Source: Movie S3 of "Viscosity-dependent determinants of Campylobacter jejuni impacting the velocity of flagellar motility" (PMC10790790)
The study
The authors grow the bacterium Campylobacter jejuni (strain 81-176), which carries a single flagellum at each pole, in liquids of different viscosity, film individual cells and measure swimming velocity in wild type and in mutants.

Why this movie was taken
It shows a mutant lacking the gene vidA (Cjj81176_0996) in low-viscosity medium, Mueller-Hinton broth with no thickener added (1 centipoise). Companion movies show wild type and other strains at 1 or 40 centipoise. For these assays cells were grown as standing cultures for 24 h at 37°C in low oxygen, diluted in the same medium, and placed between a slide and a cover slip. Imaging is dark-field with a ×100 objective: cells appear bright on a dark background because they scatter light; there is no fluorescent marker and flagella are not labelled. Single panel, with black borders at left and right. No clock or scale bar is visible in the frames supplied, and the frame interval is not stated.

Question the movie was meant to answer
How do cells of this mutant behave in low-viscosity broth, which of them move, and how far and how fast?

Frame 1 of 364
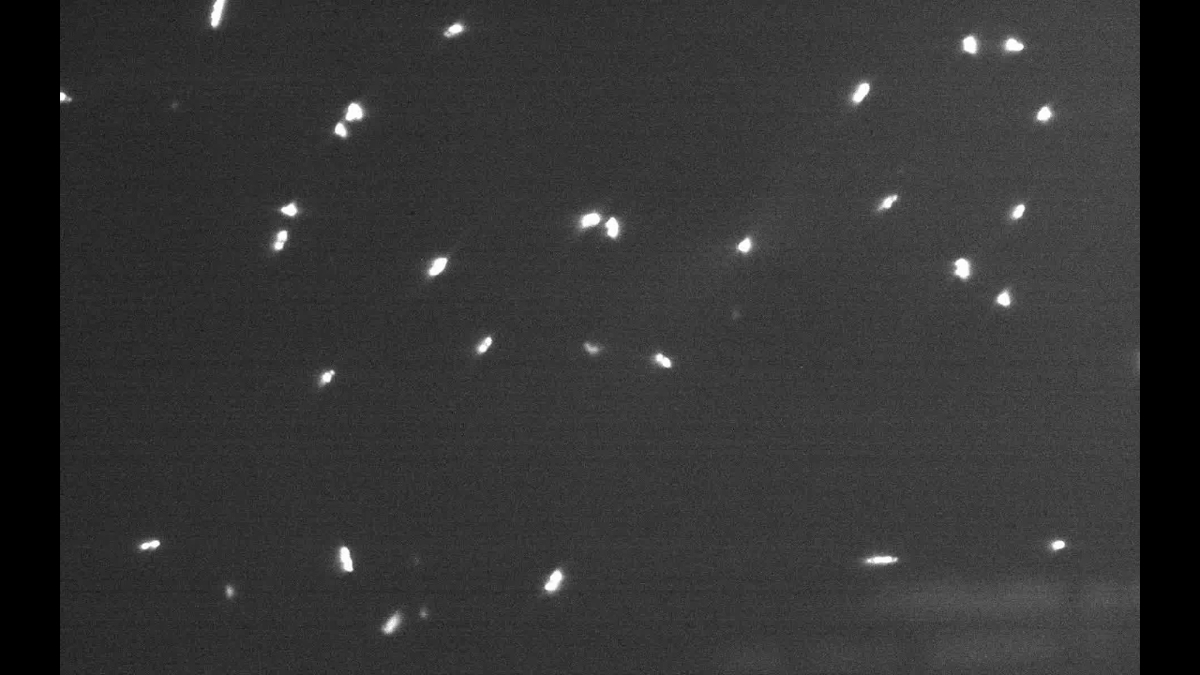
Campylobacter jejuni is a small helical rod with a flagellum at each pole, and each filament is turned by a motor driven by ion flow through its stators. In other work, the leading filament wraps around the cell body while the trailing one pushes, and swapping these roles reverses the cell; about half the cells wrap in plain broth, nearly all in thick fluid, where this species swims faster (PMC7332011). Here cells lacking vidA swim in thin broth, so the test is whether losing the gene impairs movement when drag is low. A defect in thin and thick medium alike would suggest a broad fault in flagellar assembly or rotation, whereas one confined to thin broth would point to control of motor output. Later work from this field favours the second: VidB is thought to brake the motor at low viscosity and VidA to counteract it (PMC12445086).

About thirty cells lie dispersed, mostly as single short rods, with no large clumps. Several have two lobes or a close neighbour, which could be cells late in division, touching cells or a helical body seen obliquely. Compact cells are probably short or tilted end-on, and the few faint ones lie out of focus, so the population occupies some depth. One thin, elongated cell near the lower right may be lying flat or blurred by swimming during the exposure. A single frame cannot separate swimmers from stuck or drifting cells, and the flagella themselves are not resolved.

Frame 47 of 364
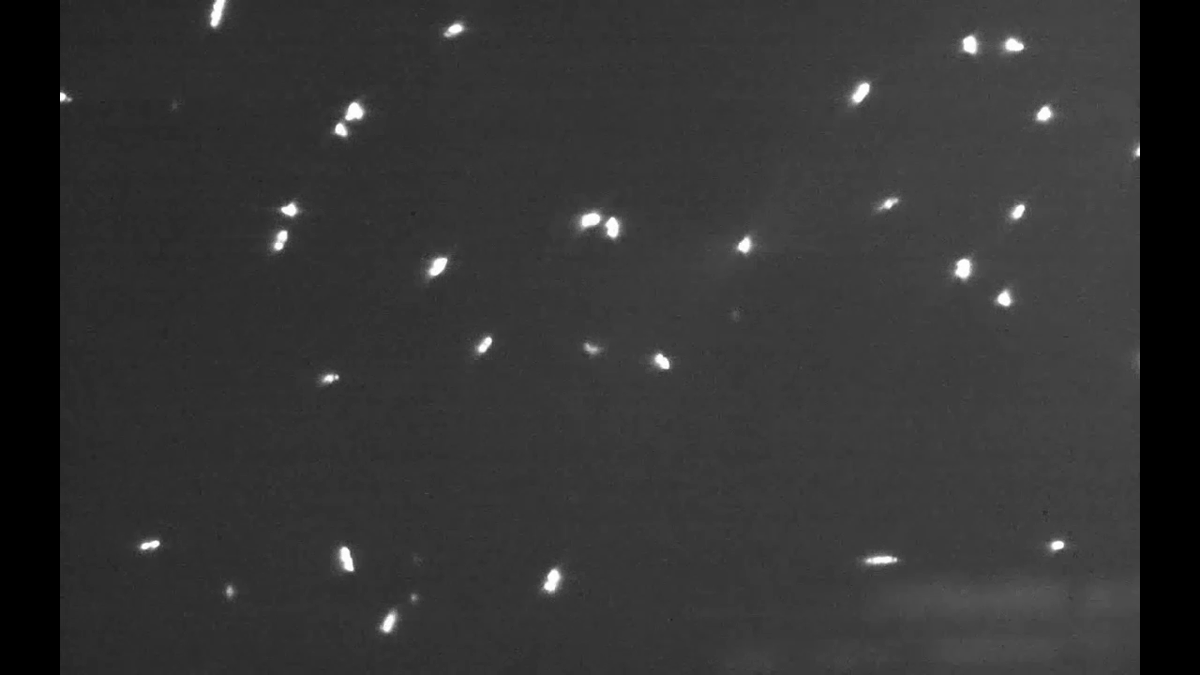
Most of these cells are probably held on the glass rather than swimming: nearly all keep both position and orientation, whereas free rods this small would jitter and turn by Brownian motion even with idle motors. Their stillness therefore says little about whether losing vidA stops flagellar rotation.

A few cells are less constrained. The rod near the bottom, left of centre, swings, jumps briefly along its axis and returns close to its starting place, and another above it pivots slightly, as expected for loose attachment at one point; thermal motion or a weakly turning flagellum could drive this. A faint, small companion beside the swinging rod does not diffuse away: it stays roughly one rod length from the rod's centre and jumps when the rod jumps, which suggests an unseen physical link.

The one candidate swimmer is a cell newly visible at the right edge, absent shortly before, though flow could also have carried it in. The thin cell at lower right keeps its place and length, so it is a genuinely long or flat-lying cell, not a swimming blur.

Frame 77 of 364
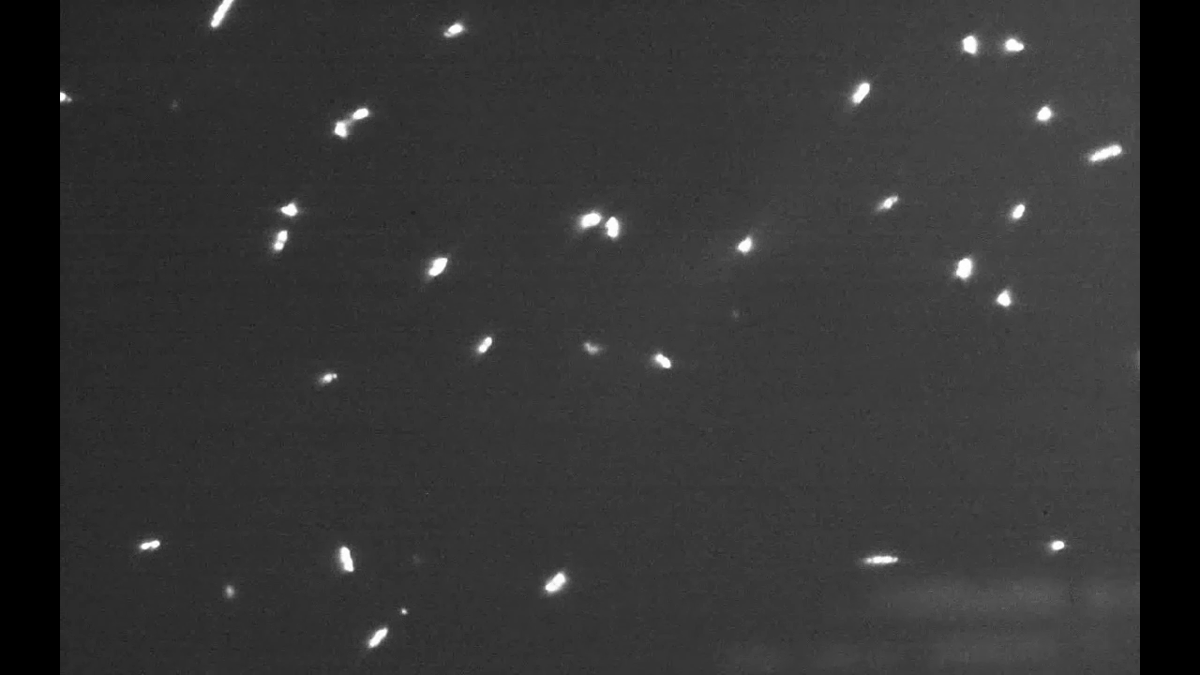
Most of this *vidA* mutant population still makes no headway, and the one candidate swimmer now looks more like a free cell drifting and tumbling. The rod at the right edge comes fully into view, but moves inward only about a body length while its long axis turns from steep to nearly horizontal. Slow displacement with reorientation fits Brownian motion plus weak flow better than a directed run, though a weakly turning flagellum remains possible without a known frame interval.

The rod near the bottom shifts by about two thirds of its length and stays there. Its middle now sits over the spot about which its lower pole swung before, so one anchor on the glass and a short flexible tether, perhaps a flagellum, would explain both places. Its faint small companion shifts the same way and keeps its distance, which again favours a physical link over local flow.

In the upper-left cluster, one cell probably pivots against its neighbour, and the rods at the top left and bottom centre tilt almost in place, as loosely held cells would. None of this demonstrates motor-driven swimming.

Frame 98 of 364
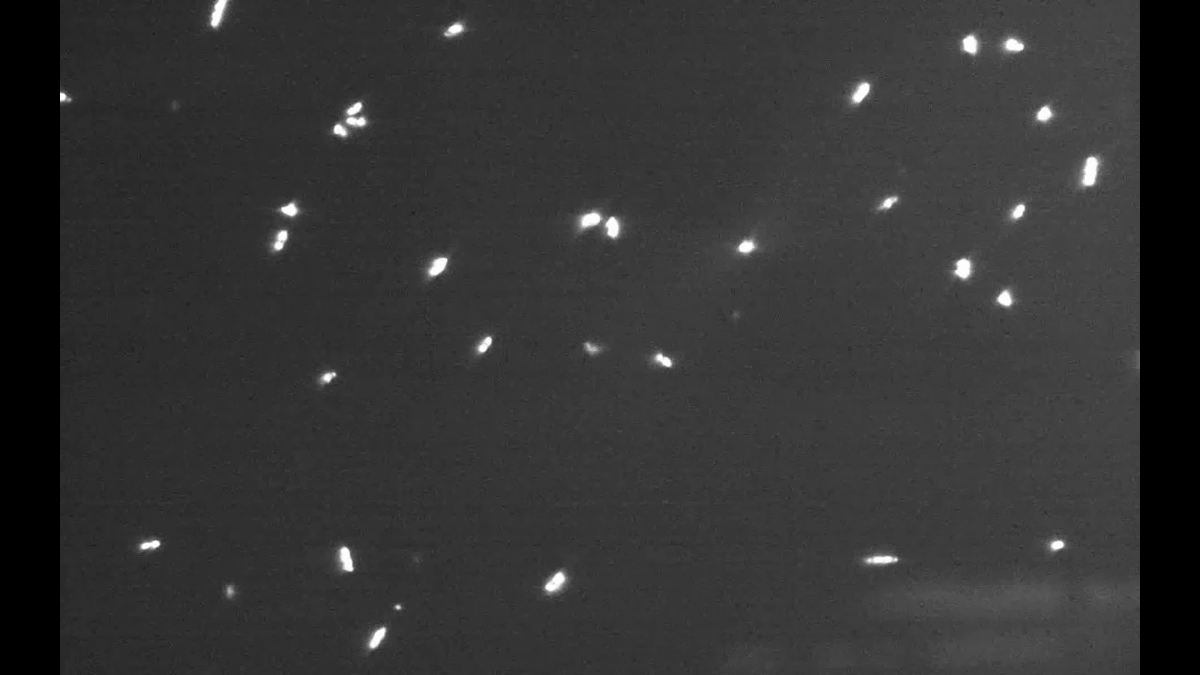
Most of the *vidA* mutant cells still make no headway, and the large rod at the right behaves more like a free body jostled by thermal motion than a swimmer. It swings from nearly horizontal to steep, back to diagonal, then steep again, while shifting by less than a body length. It briefly looks short and thick, probably as it tips out of the focal plane. A pushing flagellum should carry the cell along its long axis, so this back-and-forth turning argues against sustained propulsion, though weak or frequently reversing motors could contribute.

In the upper-left cluster, one body swings around the others and three lobes separate where two were evident. This is probably cells or cell halves coming out of overlap, since division would be far too slow.

Near the bottom, the rod rocks by about ten degrees without leaving its place, and its tiny companion sweeps with it beyond the upper pole at an unchanged distance. The two move like one jointed object, so a link, perhaps a flagellum or the remains of a division, is now more likely. The compact cell right of centre turns in place, suggesting loose attachment.

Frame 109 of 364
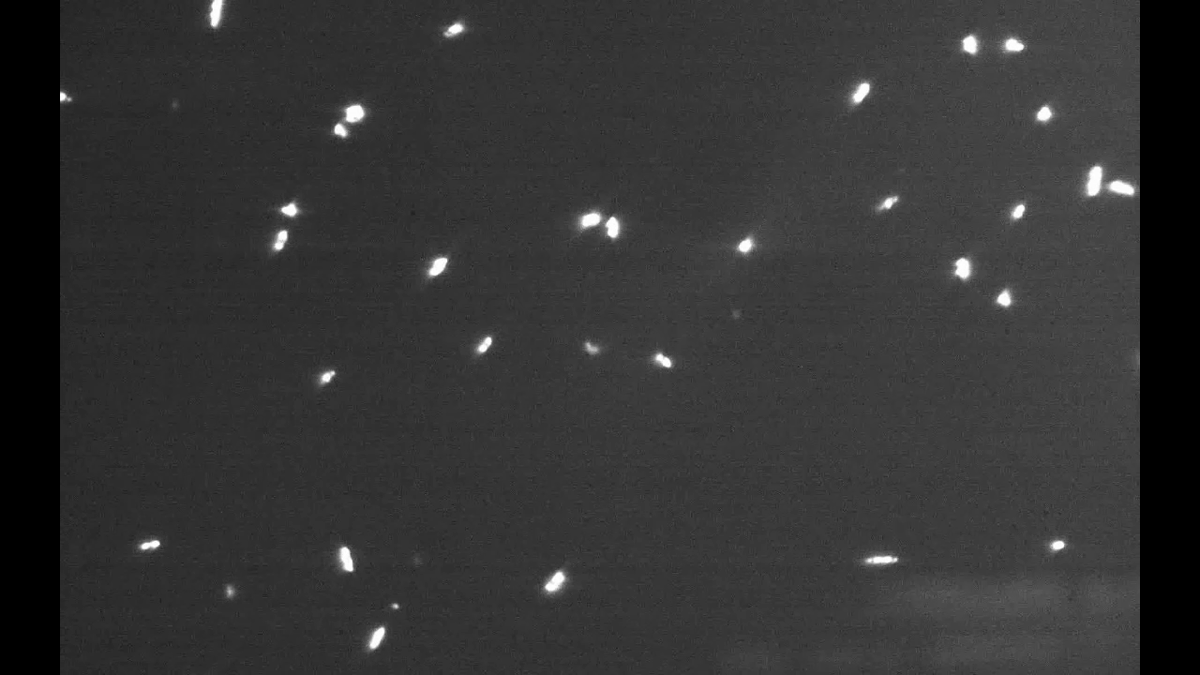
A *vidA* mutant cell now enters from the right edge and gives the strongest evidence so far for flagellar propulsion. It advances about half a body length in each of two successive steps, roughly along its own long axis, until it lies beside the large rod. Diffusion would seldom keep movement and axis aligned like this, and flow alone should also carry the large rod inward, which it does not. If this is swimming, losing *vidA* does not abolish motor function in every cell. The run is short, however, and without a frame interval its speed cannot be given.

The large rod keeps rocking between steep and diagonal and shifts slightly as the newcomer approaches, perhaps stirred by its flow, though thermal motion would suffice.

In the upper-left cluster, two of the three lobes merge again, supporting reversible overlap rather than division. The rod at the top left pivots toward upright, while most other cells stay fixed, probably on the glass.

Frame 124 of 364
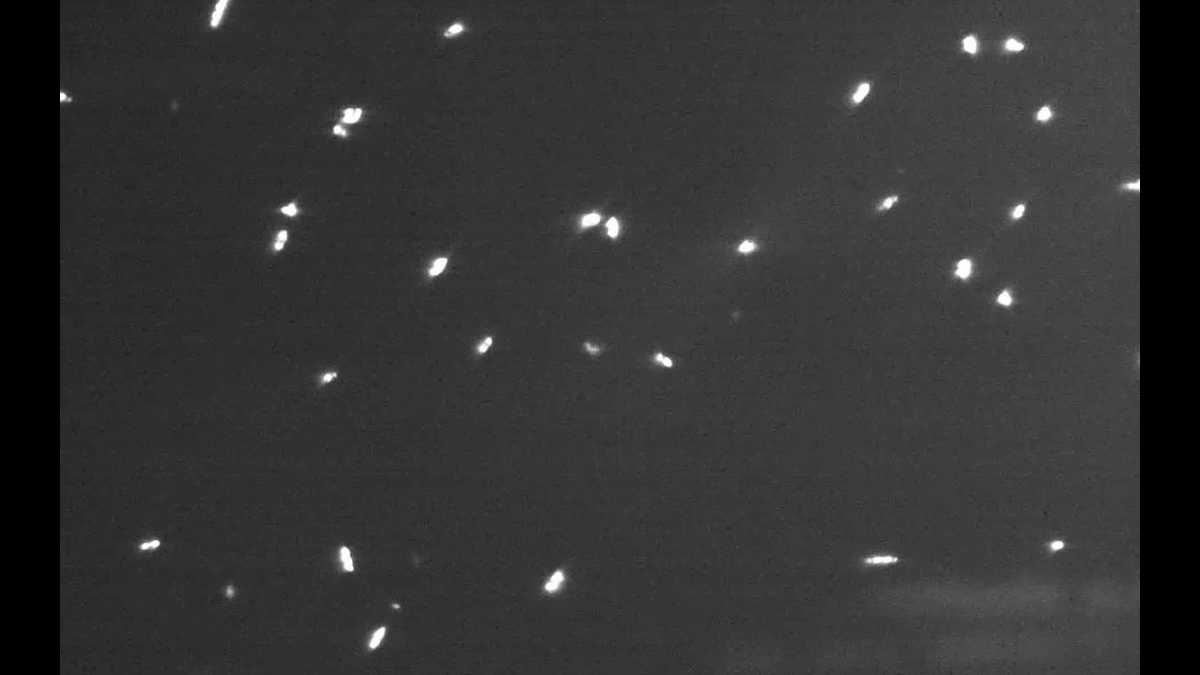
The two free *vidA* mutant cells meet and then leave the field together, retreating the way the newcomer came. The newcomer runs into the side of the large rod, and the pair first forms a branched shape, then a thick body as the rod swings into line with its partner. This joint body backs out by more than a body length, roughly along its long axis, until only one tip remains in view. The newcomer may have reversed by switching which polar flagellum leads, towing the rod through adhesion or tangled filaments. A local change in flow would also move both, and cells stuck to the glass cannot report flow, so the earlier case for propulsion remains suggestive rather than settled.

In the upper-left cluster, the larger body again resolves into two lobes, as expected for shifting overlap. The rod at the top left tilts further, and the compact cell right of centre turns almost horizontal without travelling, consistent with loose tethering. The rest stay fixed.

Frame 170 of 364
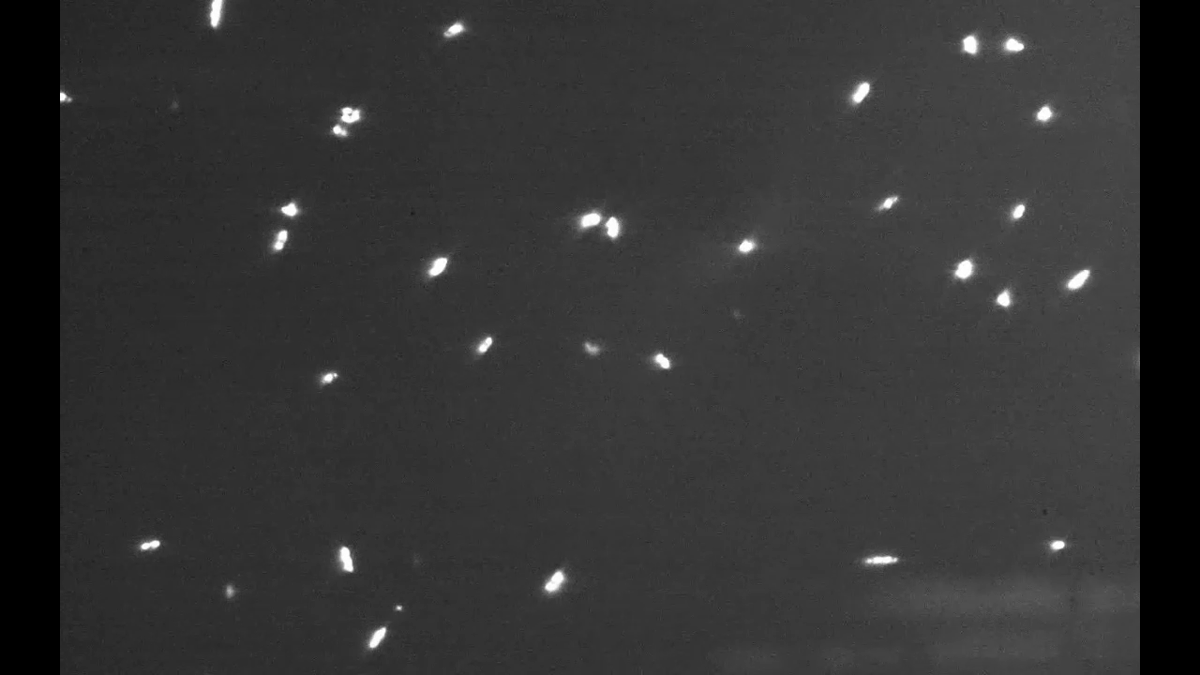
A *vidA* mutant cell comes back from the right edge, near where the joined pair left, and makes the clearest swimming run so far. It covers nearly four body lengths in about fifteen frames on an almost straight path, obliquely down into the field, at a fairly steady pace. Its course stays within about ten degrees of its long axis, and the two bend together as the cell ends tilted closer to horizontal. Straightness, pace and a path that turns with the axis fit thrust from a polar flagellum, so at least one mutant cell probably still has a working motor. Its neighbours keep their places, but they are probably stuck, so a surge of flow is not strictly excluded. Its body is about as long as the newcomer, shorter than the large rod and far smaller than the merged pair, so it is a single cell, perhaps the newcomer released from its partner while out of view.

The rod near the bottom jumps along its axis by about two thirds of its length, stays there swinging, then drops back to the same place and angle, as a cell on one flexible tether would. Its companion moves with it and keeps within range, favouring a link.

The upper-left cluster loosens into more lobes and the top-left rod pivots upright; most others remain fixed.

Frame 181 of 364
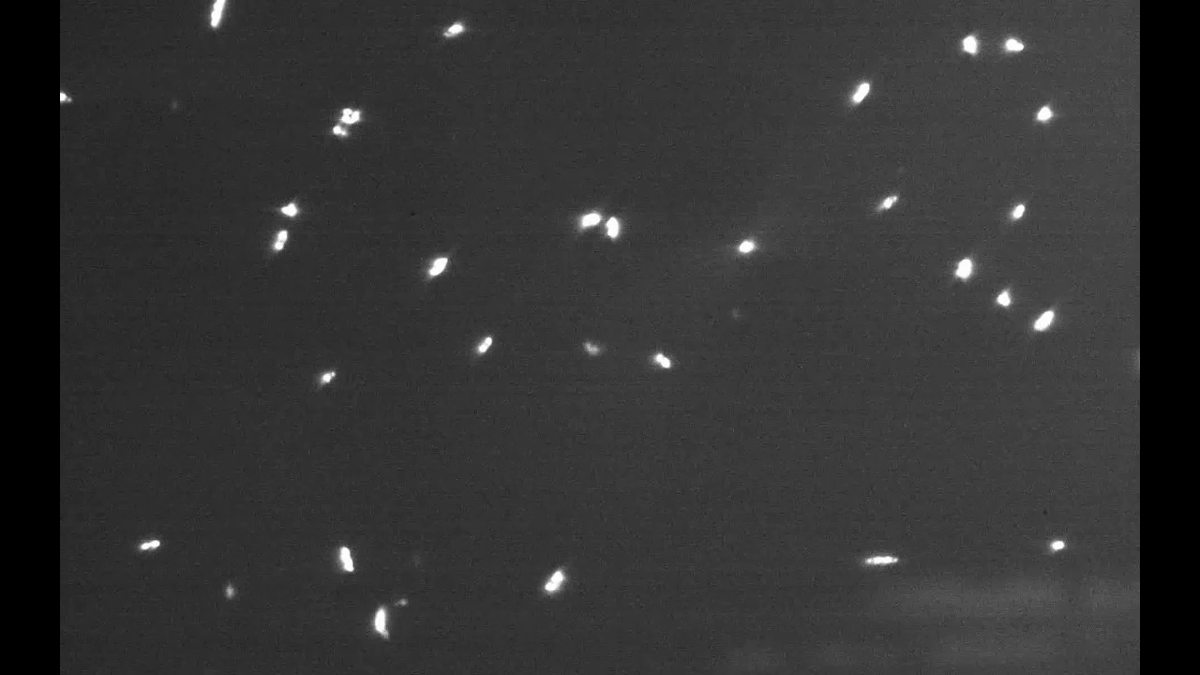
The free *vidA* mutant cell at the right carries on its run for more than another body length at nearly the same pace, then slows markedly. It covers about two body lengths down and inward, still within about ten degrees of its long axis, and it passes close to a compact fixed cell without sticking. A polar flagellum that drove it and is now losing speed fits best, because a swimmer this small stops almost at once when thrust fails and does not coast; a dying local current is the main alternative. Its body remains that of one cell, so no partner need be slowing it.

Near the bottom, the tethered rod abruptly swings upright and shifts about half its length upward, and its tiny companion moves up with it. Their shared move strengthens a link, and its direction, roughly opposite to the traveller's, argues against one uniform flow. The other cells hold place, so travel remains confined to very few of them.

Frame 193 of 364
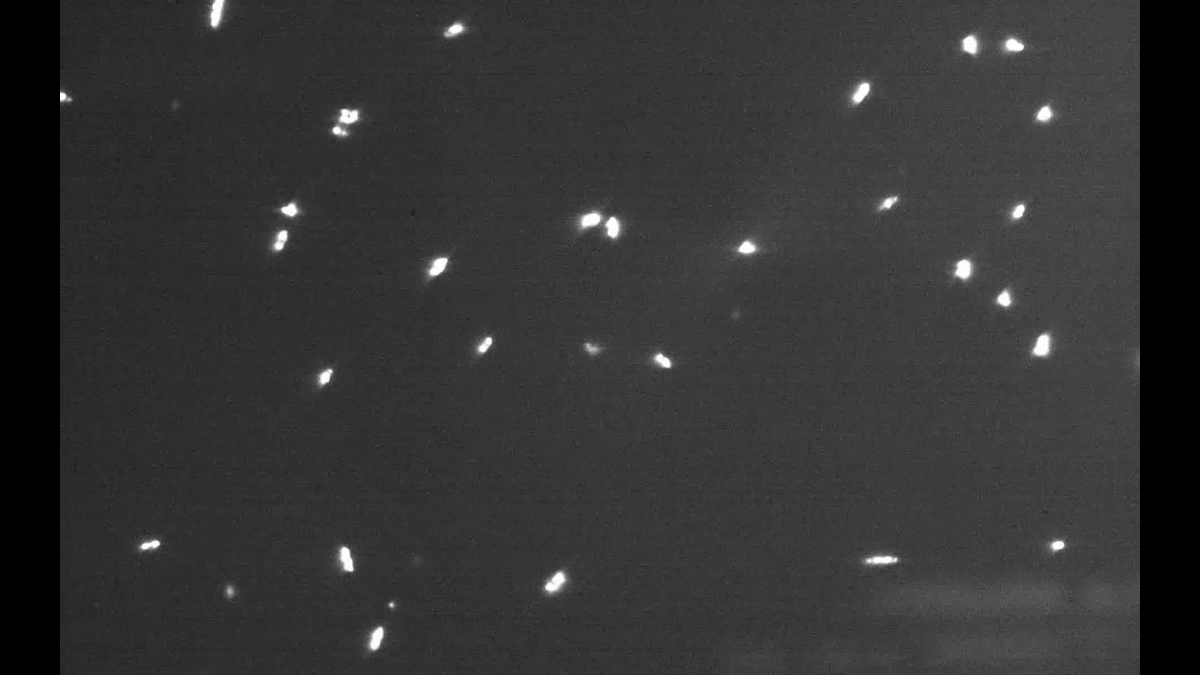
The free *vidA* mutant cell at the right has lost most of its speed and now moves much like a drifting rod. It covers only about one body length, starting, almost stopping and then starting again. Its axis turns from diagonal to steep and its course swings the same way, from obliquely inward to straight toward the lower edge, but the course turns further, leaving the two about thirty degrees apart. A failing or intermittent motor could do this, as could weak drift after the motor stopped.

Near the bottom, the tethered rod tilts from upright to diagonal and then moves down more than half its length, undoing its earlier rise, as a flexible tether would allow. Its companion first moves up and then drops with it in the last step. The two never part by more than about one and a quarter rod lengths, so the link bends but holds. The traveller also moves down, but far more slowly than the rod's sudden drop, so shared flow does not explain the drop.

One rod left of centre pivots in place; the rest stay fixed, with no fast runs.

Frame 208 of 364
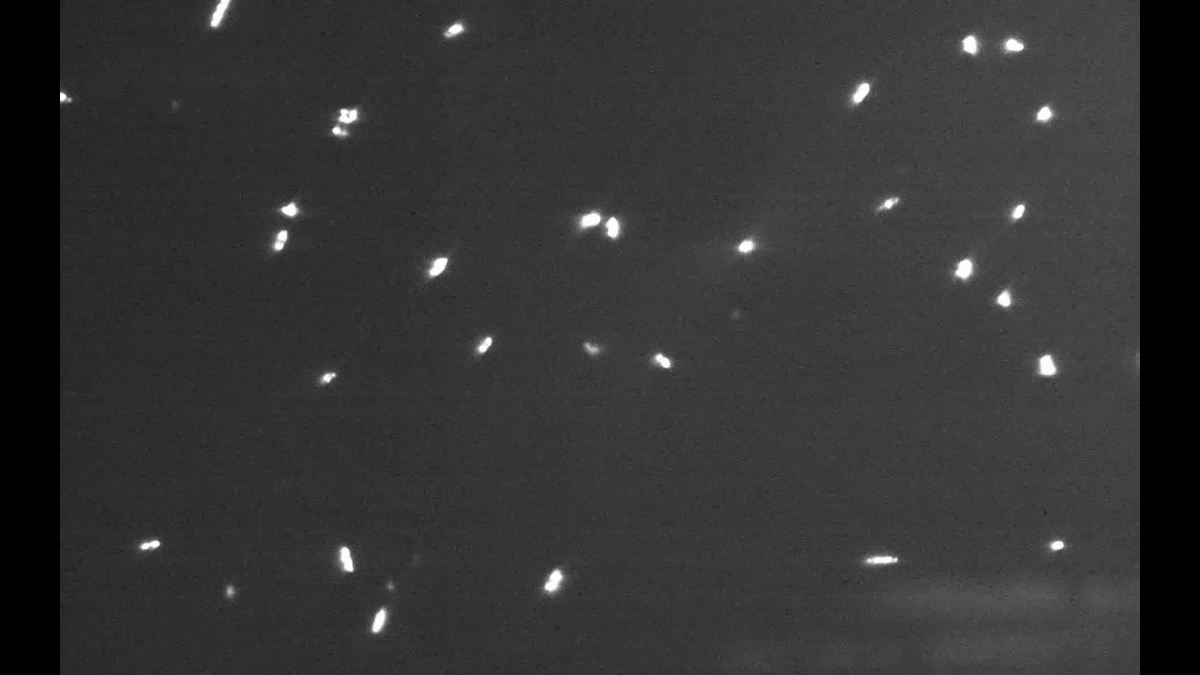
The free *vidA* mutant cell at the right is now more likely drifting than swimming: it moves a little under one body length toward the lower edge, in small uneven steps with a brief pause, at about a fifth of the pace of its earlier run. Its axis turns from slightly tilted through upright to leaning the other way while its course barely changes, as Brownian turning would allow; the axis still lies near the course on average, so feeble thrust is not excluded. Its thick look is probably tilt or defocus, since it remains the size of one cell.

Near the bottom, the tethered rod abruptly jumps up by more than half its length and upright, then holds there while tilting back. Its companion jumps aside in the same step and then climbs, always within reach of the rod, which fits a flexible link. Because the traveller moves the opposite way, one uniform flow cannot explain both. A brief flagellar turn or a thermal kick against the tether could cause the jump.

The rods left of centre, at the top left and at bottom centre pivot in place; most other cells stay fixed.

